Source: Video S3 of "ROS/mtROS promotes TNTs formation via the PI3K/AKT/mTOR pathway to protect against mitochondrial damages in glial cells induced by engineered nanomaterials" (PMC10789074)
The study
The authors expose cultured glial cells (mouse primary astrocytes and the human glioma line U251) to three engineered nanomaterials: cobalt nanoparticles, titanium dioxide nanoparticles (TiO2NPs) and multi-walled carbon nanotubes. They examine toxicity and tunneling nanotubes (TNTs), thin membrane bridges between cells that contain F-actin and are not attached to the substrate.

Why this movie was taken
It is the TiO2NP condition in a set of four live recordings (untreated, and one per nanomaterial). The cells are primary cortical astrocytes from newborn C57BL/6 mice. The single panel shows DiD, a membrane dye, in red; the authors use it to label TNTs, and the caption says it marks vesicles. The nanoparticles have no fluorescent label of their own. Images were taken on a high-content screening system every 15 min for 24 h. An HH:MM clock is printed at the start (00:00) but is not visible in the last frame. Scale bar 25 µm. The TiO2NP dose for this movie is not stated.

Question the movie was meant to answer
During TiO2NP exposure, what happens over time to the astrocytes, to any membrane connections between them, and to DiD-marked vesicles?

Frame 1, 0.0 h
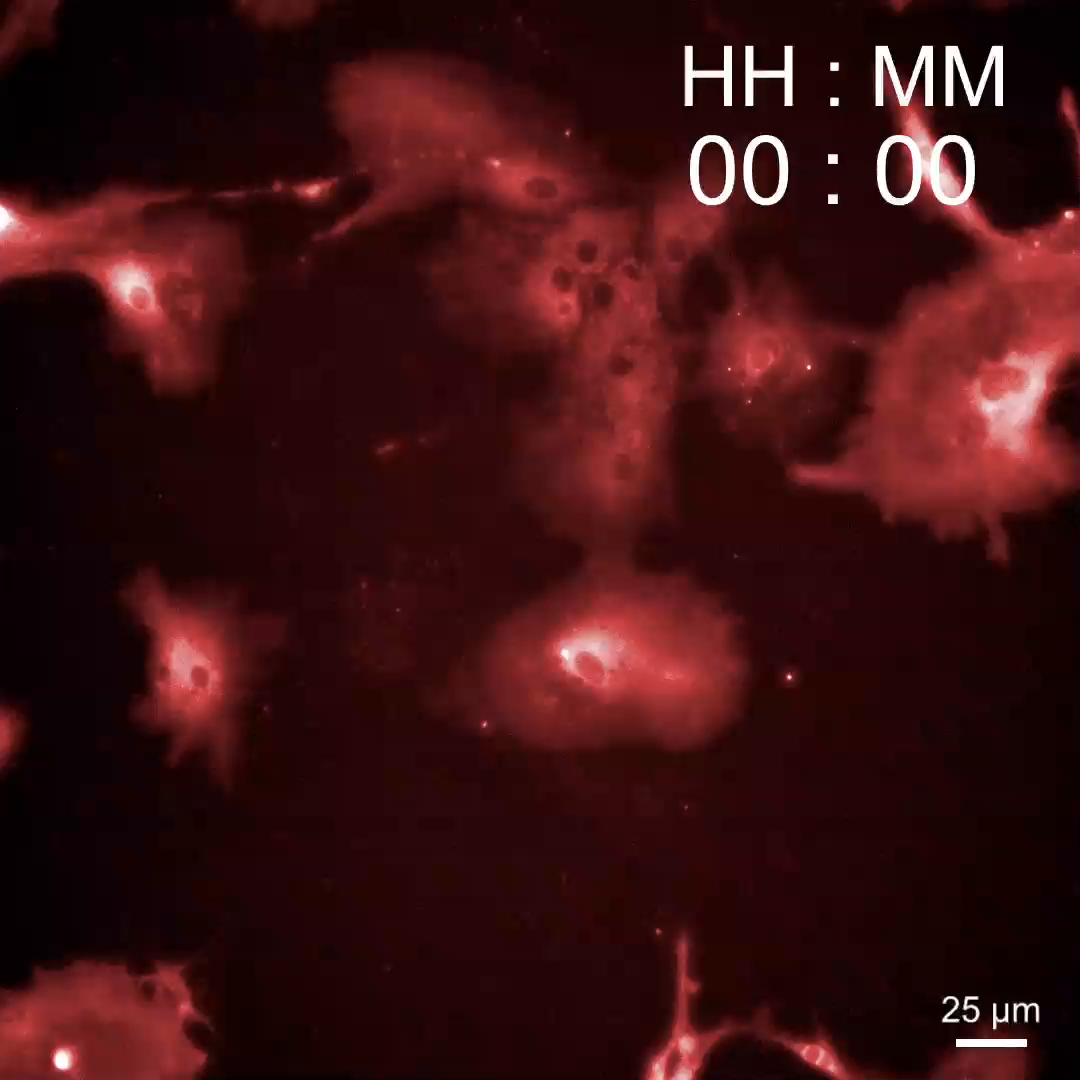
These are primary mouse astrocytes, flat glial cells that spread on actin-driven lamellae and extend processes toward one another. DiD inserts into the plasma membrane and is carried inward by endocytosis, so it reports both cell outline and internalised membrane. TiO2NPs probably enter by the same endocytic route, but they are unlabelled, so no DiD spot can be called a particle. The experiment asks whether exposure alters the cells' shape, survival and vesicle load, and whether they build or lose TNTs, which in other cells carry vesicles and organelles between neighbours.

At the start the astrocytes are sparse, mostly well spread and show no widespread rounding or blebbing. Nuclei exclude the dye, and several cells hold an intense pool beside the nucleus, probably endosomes, lysosomes and Golgi, so internalisation is already under way. A central group with several nuclei is either closely packed cells or a multinucleate cell; its borders are unresolved. A small cell near it carries discrete puncta, likely vesicles.

Contacts already exist: a thin, beaded process runs from the left-hand cell toward its upper neighbour, and a faint strand seems to link the punctate cell to the large cell beside it. Without F-actin staining or depth information, either could be an ordinary substrate-attached process rather than a TNT.

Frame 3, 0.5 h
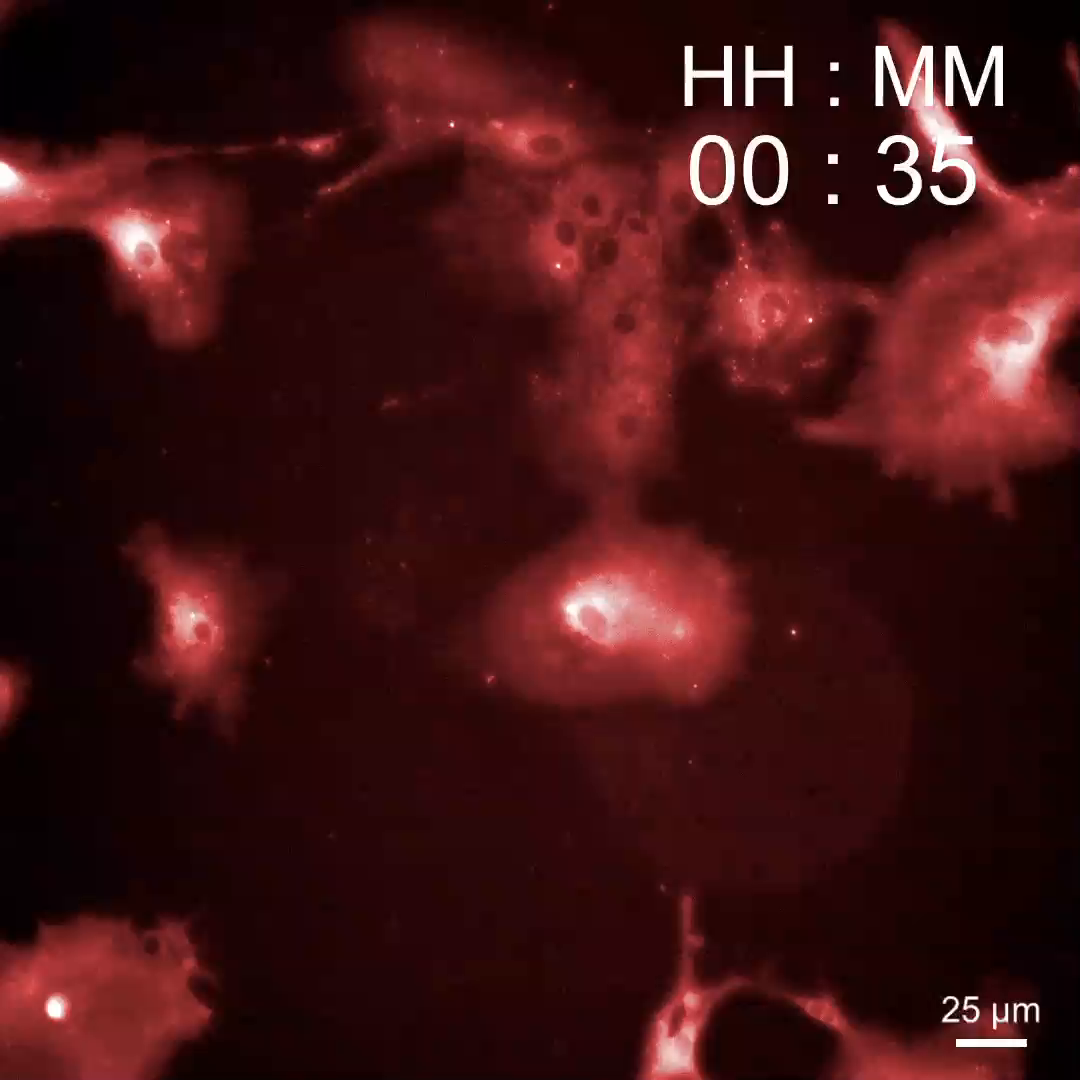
The small punctate astrocyte is the most active cell over these 35 minutes. Its DiD puncta go from a handful to a dozen or more, first around the nucleus, then in a row near its lower margin and along the beaded process extending from its upper side. Endocytosis is probably moving dyed membrane into endosomes, with some vesicles sitting in the cell's edge and processes. A small focus change could also have sharpened puncta already there, and uptake in response to TiO2NPs cannot be separated from ordinary dye internalisation.

In the solitary cell below the central group, the bright perinuclear pool spreads steadily away from the nucleus into the cytoplasm, consistent with a growing endosome-lysosome compartment, although local thickening could look similar.

The strand to the large astrocyte and the left-hand beaded process both persist, but no vesicle is seen crossing between cells. The astrocytes stay spread without rounding, so there is no early overt toxicity; their shared displacement is field drift, not migration.

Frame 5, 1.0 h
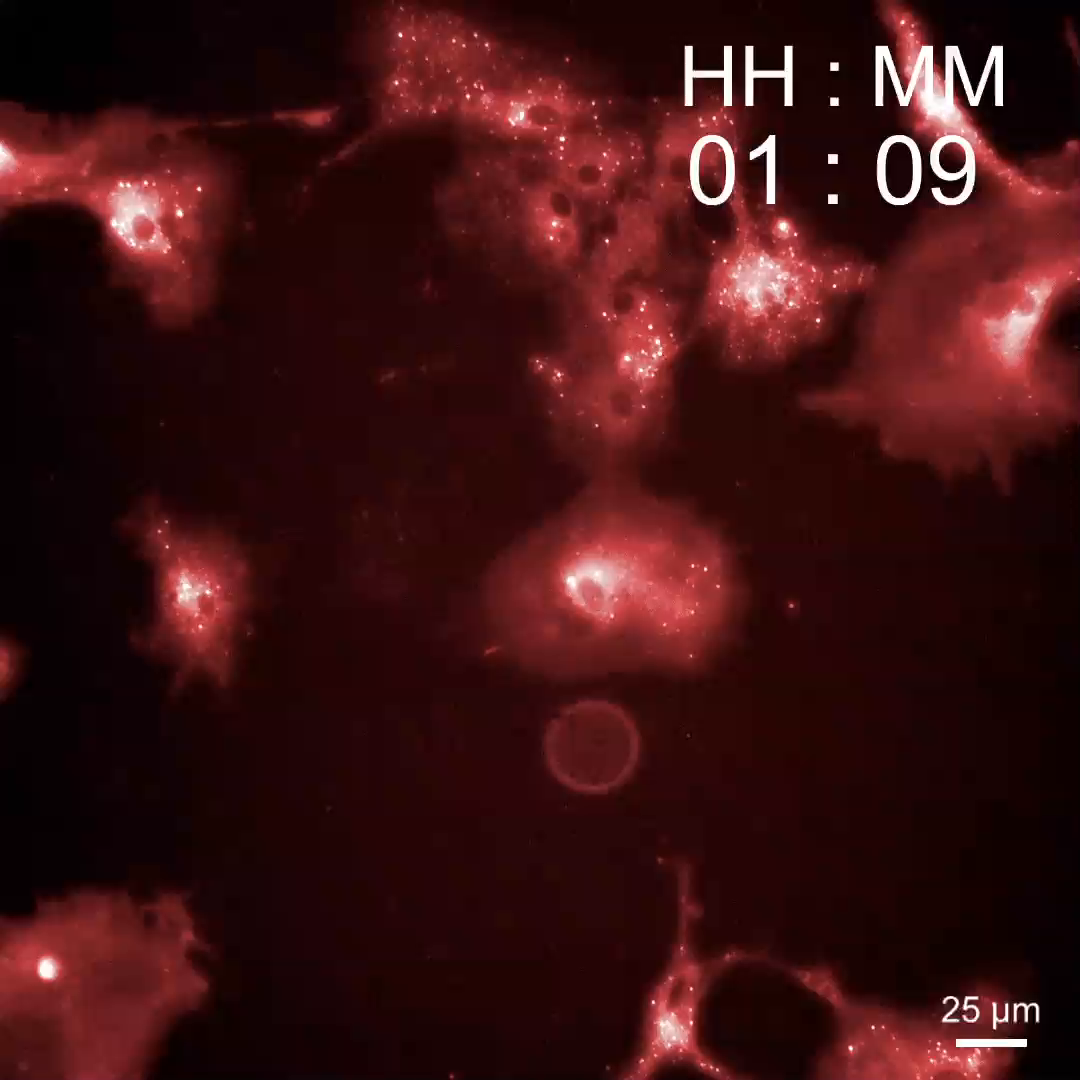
Internalised membrane now appears as discrete vesicles in most of the astrocytes. Dozens of DiD puncta fill the central group and its upper neighbour, and the small cell packs a dense cluster around its nucleus, consistent with endosomes moving inward toward late endosomes and lysosomes. In the solitary cell, the diffuse pool beside the nucleus shrinks back as puncta appear in the surrounding cytoplasm. The large astrocyte and the lower-left cell show few puncta, so vesicle load differs between cells.

The 00:52 image is a copy of the 00:35 one, so the puncta appear within one real step rather than after a pause. A speck on the substrate stays equally sharp across that step, so a focus shift is not a good explanation. Cells dyed at the same moment would internalise the labelled membrane together, which fits the synchrony. In the untreated recording puncta also appear within the first two hours, so neither particle uptake nor a TiO2NP effect can be inferred.

Puncta line the small cell's process toward the large astrocyte, and a fine strand to the central group becomes visible, possibly a TNT. No transfer is seen, and the cells remain spread.

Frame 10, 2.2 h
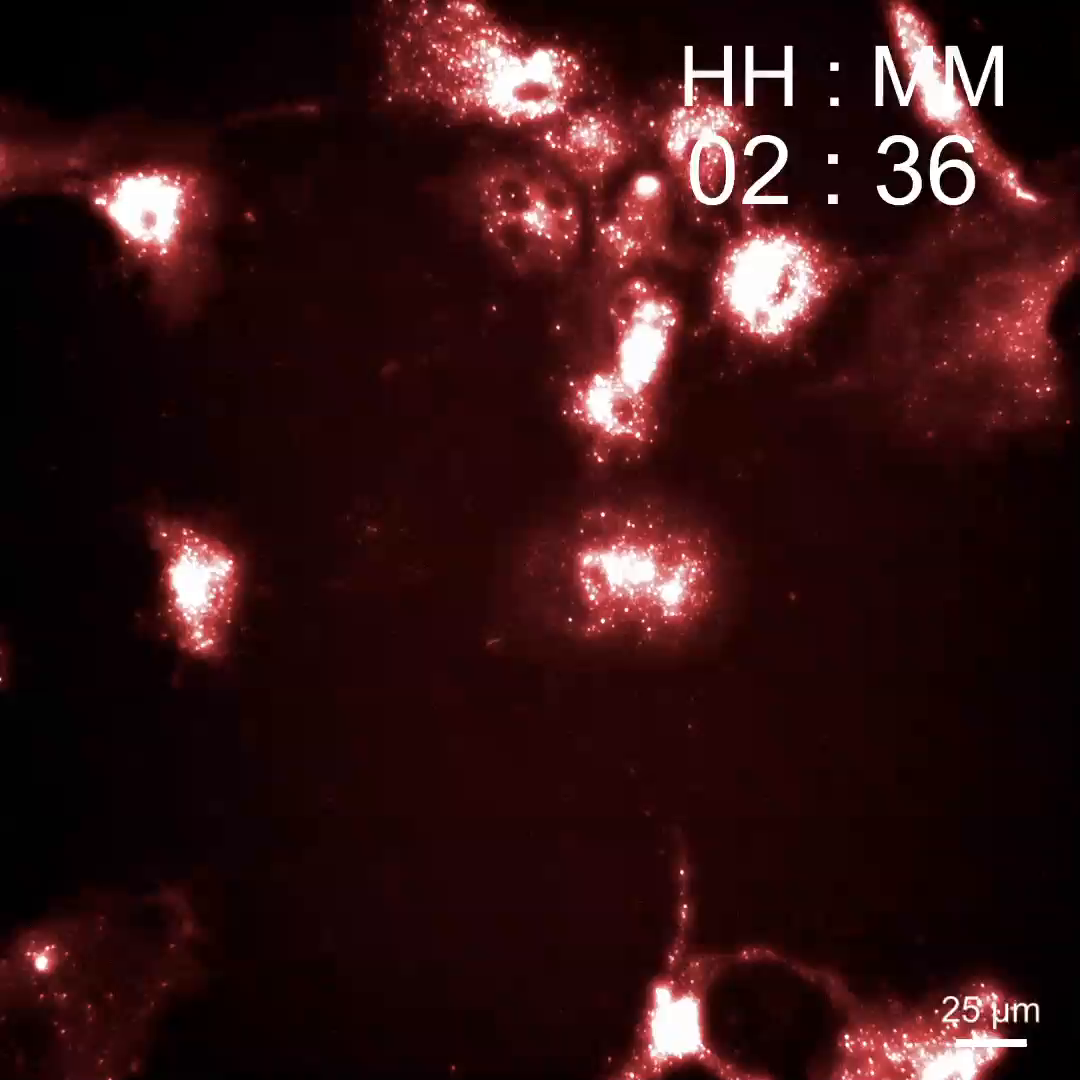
The astrocytes are moving dyed membrane from surface to interior: DiD fades across the lamellae while vesicles merge into dense clusters beside the nuclei. This fits endosomes travelling inward along microtubules to late endosomes and lysosomes. The small cell leads, closely followed by the left-hand cell, then the central group and the top cell, and finally the solitary cell. The apparent pause between 02:01 and 02:19 is a repeated image, so accumulation after 01:09 is essentially continuous. The background between cells darkens while the clusters brighten, so a simple rise in display contrast would not explain it.

The large astrocyte differs: its perinuclear pool dims into scattered puncta. Its margin is still faintly visible, so lost surface dye can mimic retraction. The central group resolves into separate vesicle clusters around nuclei, favouring packed cells over one multinucleate cell.

The lower cell's processes persist and carry puncta, but the small cell's fine strand is no longer clear, either lost or too dim. No transfer or clear death is visible, and ordinary dye uptake could explain this without TiO2NPs.

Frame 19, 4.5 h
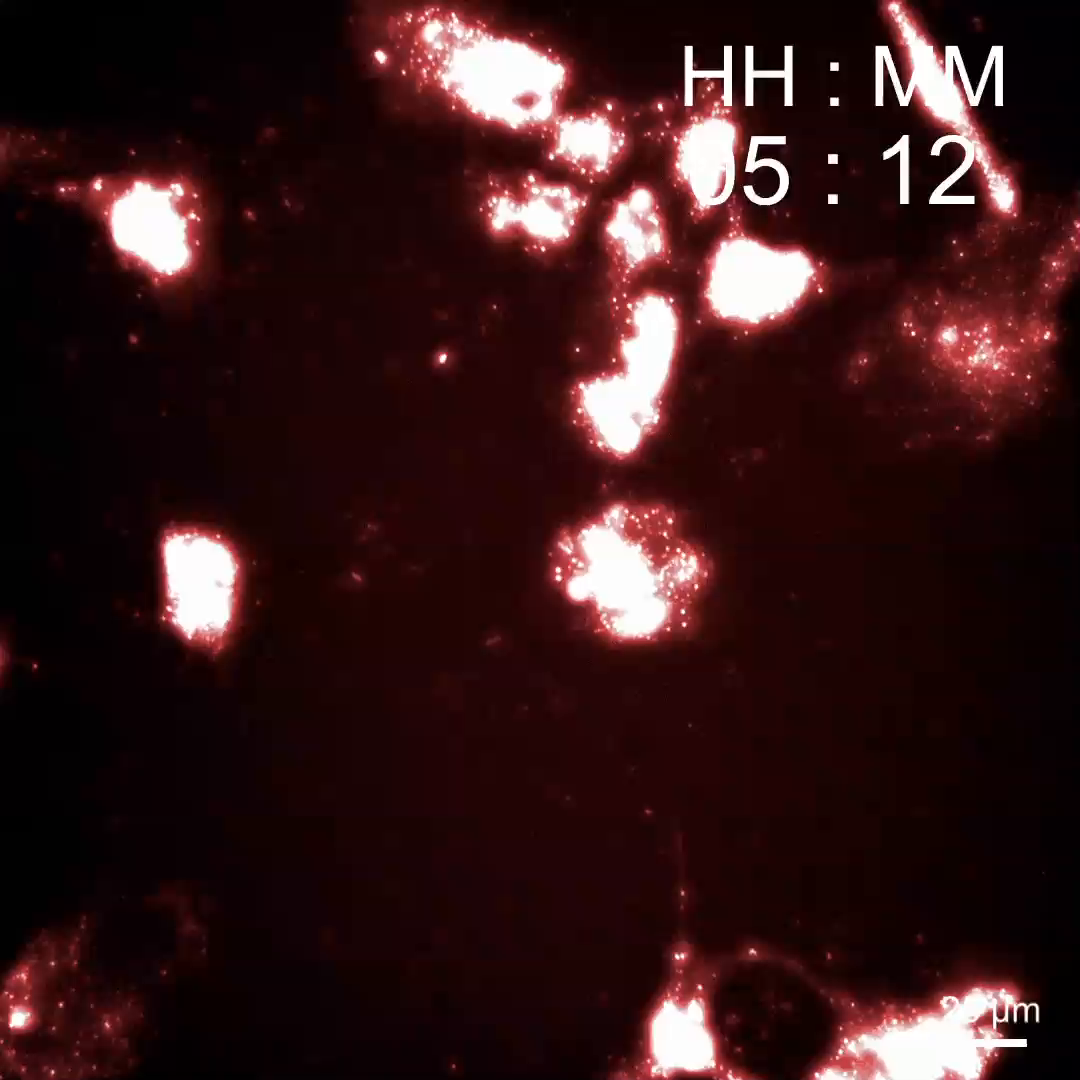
The astrocytes keep concentrating dyed membrane around their nuclei, and separate vesicle clusters merge into dense masses, probably packed late endosomes and lysosomes. The small cell leads: its nuclear shadow shrinks by 03:28 and is gone by 04:03. The solitary cell fills more gradually through 05:12, with loose puncta still along one side, while its faint peripheral sheet fades. Continued dye uptake or cell thickening could add to the signal; saturation now hides individual vesicles and nuclei.

The large astrocyte still lags, its diffuse signal giving way to scattered puncta around the nucleus. The left-hand and lower-left-of-centre cells look more compact, but because surface dye is fading, rounding or TiO2NP injury cannot be separated from dye redistribution. No blebbing or fragmentation is clear.

From 03:28 the small cell shows a pointed extension toward the large astrocyte and a short strand toward its upper neighbour, a possible TNT. The lower cell's process persists but dims. No vesicle transfer is resolved.

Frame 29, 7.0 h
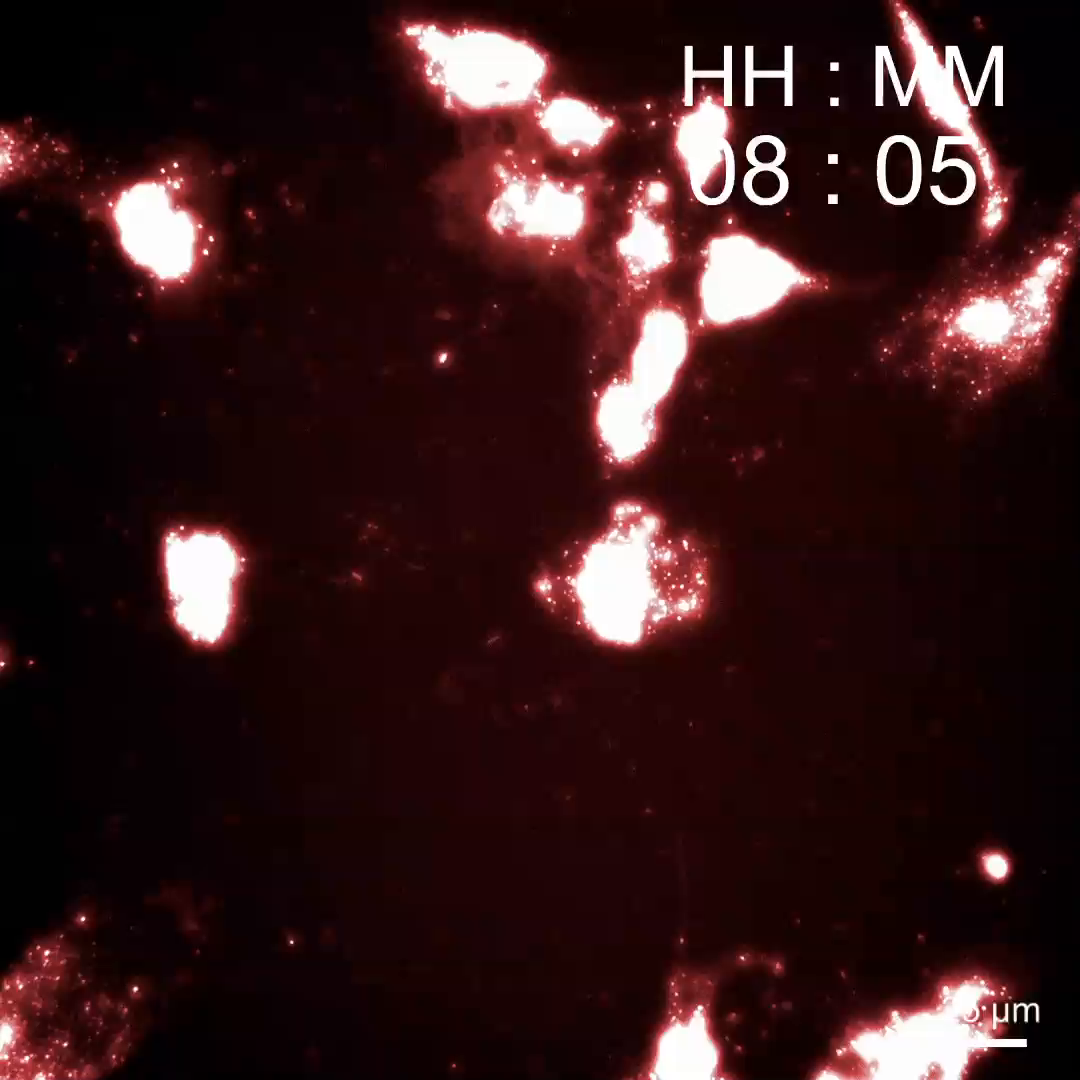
The punctate neighbour beside the central group probably dies in this interval. Between 06:21 and 06:38 a diffuse, wispy DiD sheet appears around it in a single step and near full width, then hardly changes through 08:05. A growing lamella would advance gradually, so sudden dye entry into a cell whose membrane has failed fits better. The companion MitoTracker recording of the same field agrees: this cell's signal drops to about a third at nearly the same time while its neighbours keep theirs. One death does not show that TiO2NPs caused it.

The large astrocyte, until now a laggard, is gathering its internalised membrane. Its scattered puncta converge into a perinuclear cluster that is compact by 06:38 and dense by 08:05, while other vesicles fill an arm pointing away from the small cell. This fits delayed inward endosome transport with cell polarisation.

The small cell sharpens into a triangle by 05:46 and keeps a puncta-bearing tip toward the large astrocyte. A faint strand continues beyond it, possibly a TNT, but no vesicle crosses. The lower cell's upward process fades almost completely and its arched contact with its neighbour breaks into puncta, suggesting retraction or dye loss. A round DiD-rich body, present by 05:46 and then stationary, may be settled debris.

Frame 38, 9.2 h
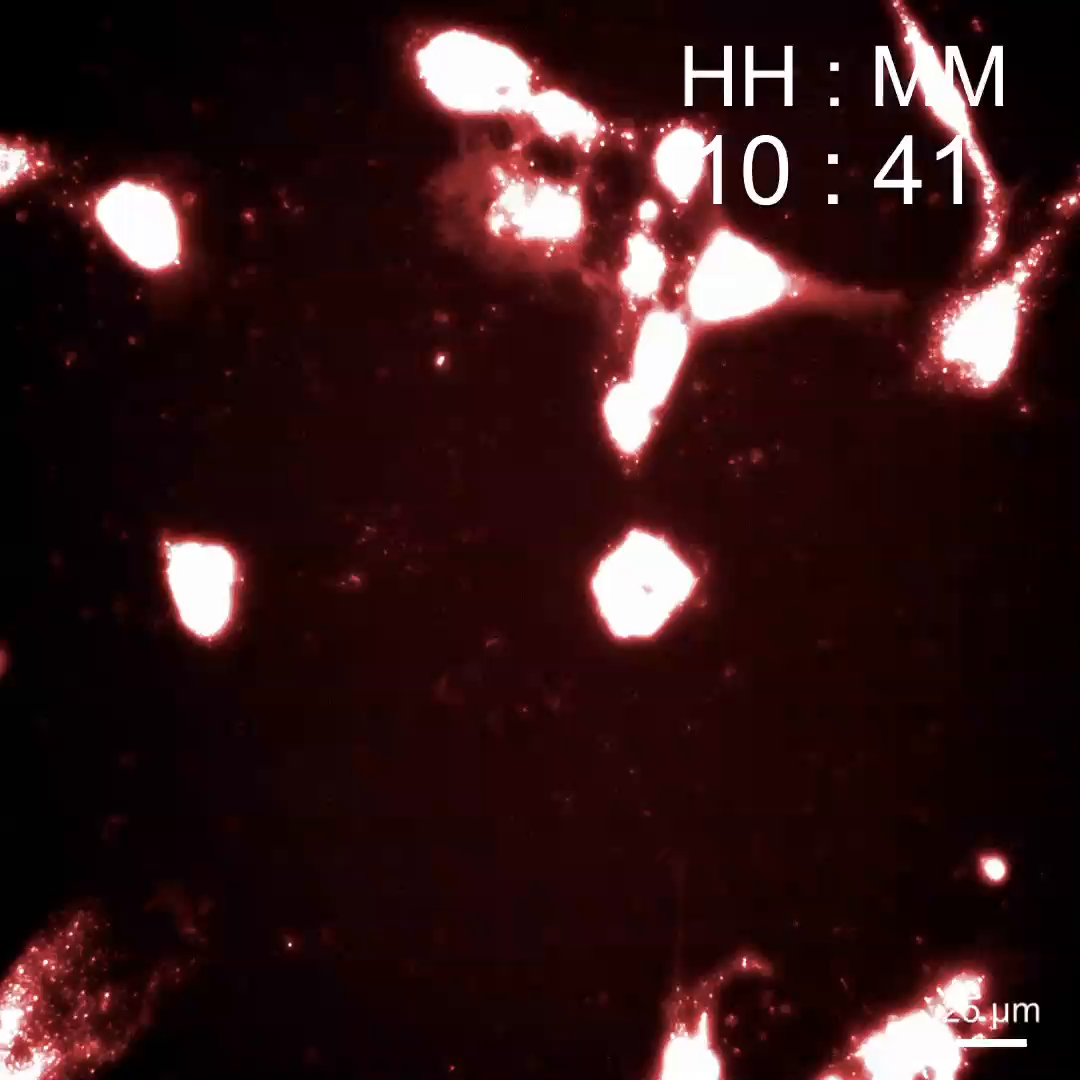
The solitary cell and the large astrocyte finish drawing their internalised membrane inward. The solitary cell's side puncta steadily join the main mass and are gone by 10:24, leaving a compact, angular body. The large astrocyte's cluster expands into a solid mass as its surrounding vesicles thin out, though its arm still carries puncta. Inward endosome transport probably explains much of this, but the simultaneous loss of outlying vesicles also fits retraction of the cell body. TiO2NP stress is possible but not shown, and neither cell blebs or fragments.

The small cell's strand stays faint through 09:49, then by 10:24 becomes a broad, tapering extension toward the large astrocyte. Its width and wedge-shaped base favour an actin-driven process or thin lamella over the TNT suggested earlier. The abrupt brightening could be dye entering an existing process, or a focus change. Its tip appears to stop short of the large astrocyte, and no vesicle crosses.

The top cell and its small neighbour, previously separated by a gap, now touch; membrane continuity is unresolved.

